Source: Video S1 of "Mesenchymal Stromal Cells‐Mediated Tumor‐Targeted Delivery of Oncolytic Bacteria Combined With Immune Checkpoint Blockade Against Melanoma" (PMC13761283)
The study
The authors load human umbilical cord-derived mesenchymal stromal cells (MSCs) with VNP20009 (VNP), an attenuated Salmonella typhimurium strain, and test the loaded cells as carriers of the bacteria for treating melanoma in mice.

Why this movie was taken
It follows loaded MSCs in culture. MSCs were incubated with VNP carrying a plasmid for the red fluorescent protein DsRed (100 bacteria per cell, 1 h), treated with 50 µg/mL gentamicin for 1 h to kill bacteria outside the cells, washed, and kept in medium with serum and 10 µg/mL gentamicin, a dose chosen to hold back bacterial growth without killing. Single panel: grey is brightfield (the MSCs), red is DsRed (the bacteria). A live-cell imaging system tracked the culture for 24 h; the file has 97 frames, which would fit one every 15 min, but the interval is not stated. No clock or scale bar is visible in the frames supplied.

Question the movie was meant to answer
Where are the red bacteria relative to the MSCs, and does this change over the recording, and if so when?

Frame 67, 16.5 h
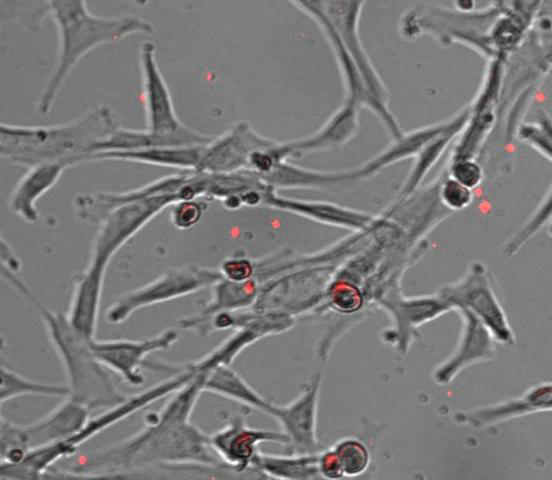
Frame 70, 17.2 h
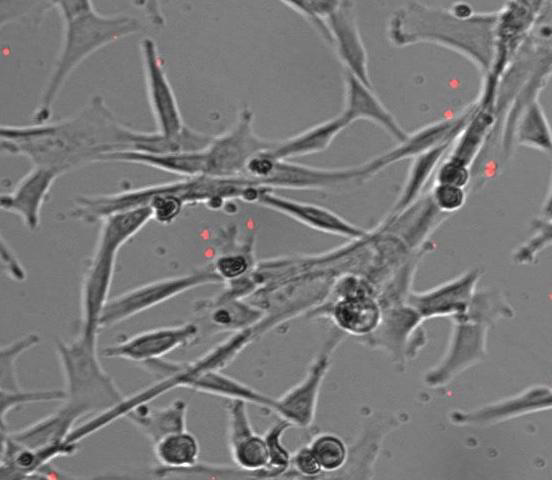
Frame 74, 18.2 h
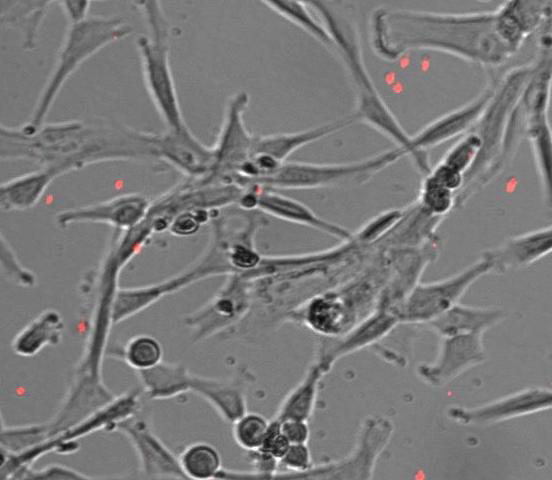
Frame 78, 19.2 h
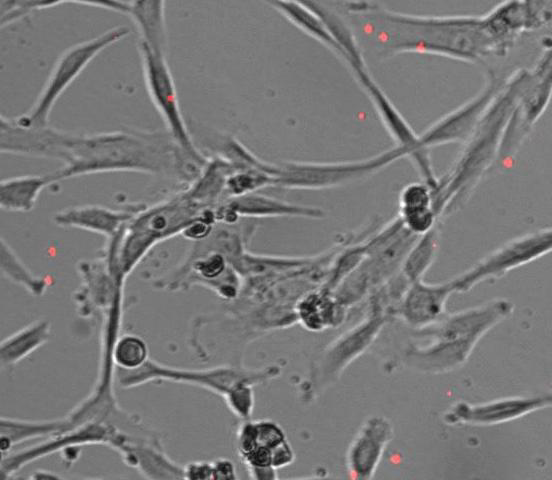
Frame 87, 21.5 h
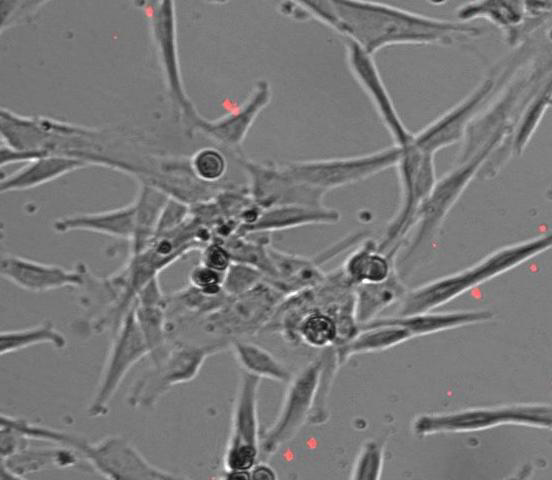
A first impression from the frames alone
Dark inclusion carried by a living MSC for hours: possible engulfed apoptotic body. Frames: a smooth, dark, DsRed-negative body about the size of a shed apoptotic body lies over one spread MSC from about 17 h and clearly from 18.5 h to the end. It moves inward with the host as the host contracts and changes shape, while the fixed background speck nearby stays put. A similar dark spot appears to travel with a triangular MSC from about 7.5 to 13 h. The notes do not mention either. Known: many mesenchymal cells can clear nearby corpses. Inference: the MSC has taken up a fragment. If corpse fragments carry bacteria, this would be a second, non-invasive route by which VNP could pass between carriers. A flat overlay cannot exclude a body stuck on top.

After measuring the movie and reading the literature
Cell debris rides on stem cells all day
One small dark ball that never glows red is carried by cultured stem cells through the whole 24-hour film; it is already there in the first frame, so the film records no swallowing, and whether the ball is inside or on the cells cannot be told.

The first reader saw a smooth dark round body riding on a spread MSC late in the movie, and a similar spot in a triangular MSC earlier, and suggested that MSCs engulf fragments of dead neighbours and so might pass on bacteria. The tests that would decide this (z-stacks, membrane label, acid dye, washing) cannot be run on this flat movie, and one body is all I could follow.

The body is there. In frames 68-97 it moves with the host texture around it: residual 2.1 px against 5.0 px with shuffled steps, 0 of 5000 shuffles as small, n=28. Co-movement was weaker earlier (r 0.39-0.72 per axis). It is cargo of the cell, not dust.

Tracing it back changes the story. The triangular-cell spot is very probably not a second example: as that cell stretches into a spindle and comes in from the right edge, it brings the body with it. With guided positions the body is found in 97 of 97 frames. Automatic tracking failed at the spindle stage, so there is perhaps a 10% chance of two objects. If it is one, it predates the first blebbing corpse I noticed (about 2.5 h), and no uptake is recorded. Its width (7.3-8.5 px by stage) matches 7 nearby debris bodies (6.1-8.6 px); that it is old debris is inference.

Inside or on top is unsettled. By eye it protrudes from a cell at frames 1-2, is pinched between cells at 13-15, and trails at the tip at 57-68; it may change cells up to twice. A crude bright-margin measure agrees in part: 7 of 9 frames at 12-20, 10 of 12 at 57-68, 19 of 24 at 74-97. Against this, it is 0 of 3 at frames 1-3 and 1 of 29 at 28-56. A surface-held fragment is only modestly favoured over an engulfed one.

The bacterial part has no support: 0 of 97 frames show red at the body, though places with visible bacteria score 99-219. Frame 67, the reader's first, also carries a one-frame red-rim artefact.

The paper uses this movie for bacterial release only; passages and the supplement text found nothing on debris uptake, and its figures were not available. The nearest opened paper filmed MSCs taking up labelled apoptotic fragments (PMC9537123); cargo passing (PMC10820749) and uptake of Salmonella-infected cells (PMC10837083) are known elsewhere. The three other movies are intravital. One unlabelled object: real, ordinary, and not evidence for a second route.

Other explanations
(1) Engulfed fragment in a vacuole, at least from frame 28 on (about 38%). For: 28 of 29 frames at 28-56 without a bright margin, moves with the host, MSC uptake of fragments is known. Against: margin positions before and after, apparent host changes; no marker. (2) Endogenous inclusion, condensed vacuole, lipid or nucleolus (about 12%). Against: lies at or beyond cell edges early and beside the oval nucleus at frame 78; a fainter ring-like spot in a neighbouring cell shows such structures may exist here. (3) Dust on dish or optics: excluded by co-movement in frames 68-97 (p<0.001). (4) Two objects taken for one across frames 61-68 (about 10%, independent of the above): automatic tracking failed there. If so, the late body's origin is unknown before frame 68, and the frame-1 argument applies only to the early body. (5) VNP-loaded fragment infecting a new carrier: no support, 0 of 97 red-positive frames; a load below detection cannot be excluded.

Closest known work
Nearest opened: PMC9537123 (passages): human Muse cells, MSCs and neural stem cells phagocytose apoptotic cell fragments, with time-lapse including MSCs; same cell type and cargo class, but cargo labelled and uptake shown. Left as new here: only that one unlabelled body stayed visible and was carried for 24 h in a VNP-loaded culture. PMC7864402 (opened, passages): mesenchymal and epithelial lines engulf dead homotypic cells, mesenchymal ones at low rates (1.01% of Tenon's capsule fibroblasts at 4 h). PMC10820749 (opened, passages): dying-cell cargo passed between cells, including laterally between Muller glia in zebrafish; resembles the apparent handover but with labels. PMC10837083 (opened, passages): neighbours engulf Salmonella-infected enterocytes, with the authors noting intracellular bacteria may stay in a niche; the reader's 'second route' in epithelium, whereas this body is DsRed-negative. Not opened: PMC11390485 (corpse digestion by epithelial and mesenchymal tissue cells), PMC10055666 (Salmonella and adipose MSCs).

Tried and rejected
Automatic backward LoG tracking: lost the body at the spindle stage. Automatic following of a second, left-cluster body: failed, slid onto cell texture, so no second body is counted. Left-cluster bodies as the intended target: do not fit the description. Drift or dust: rejected. DsRed in the body: none, with positive controls. Triangular-cell spot as an independent second example: rejected as probably the same object. Other movies: wrong modality.

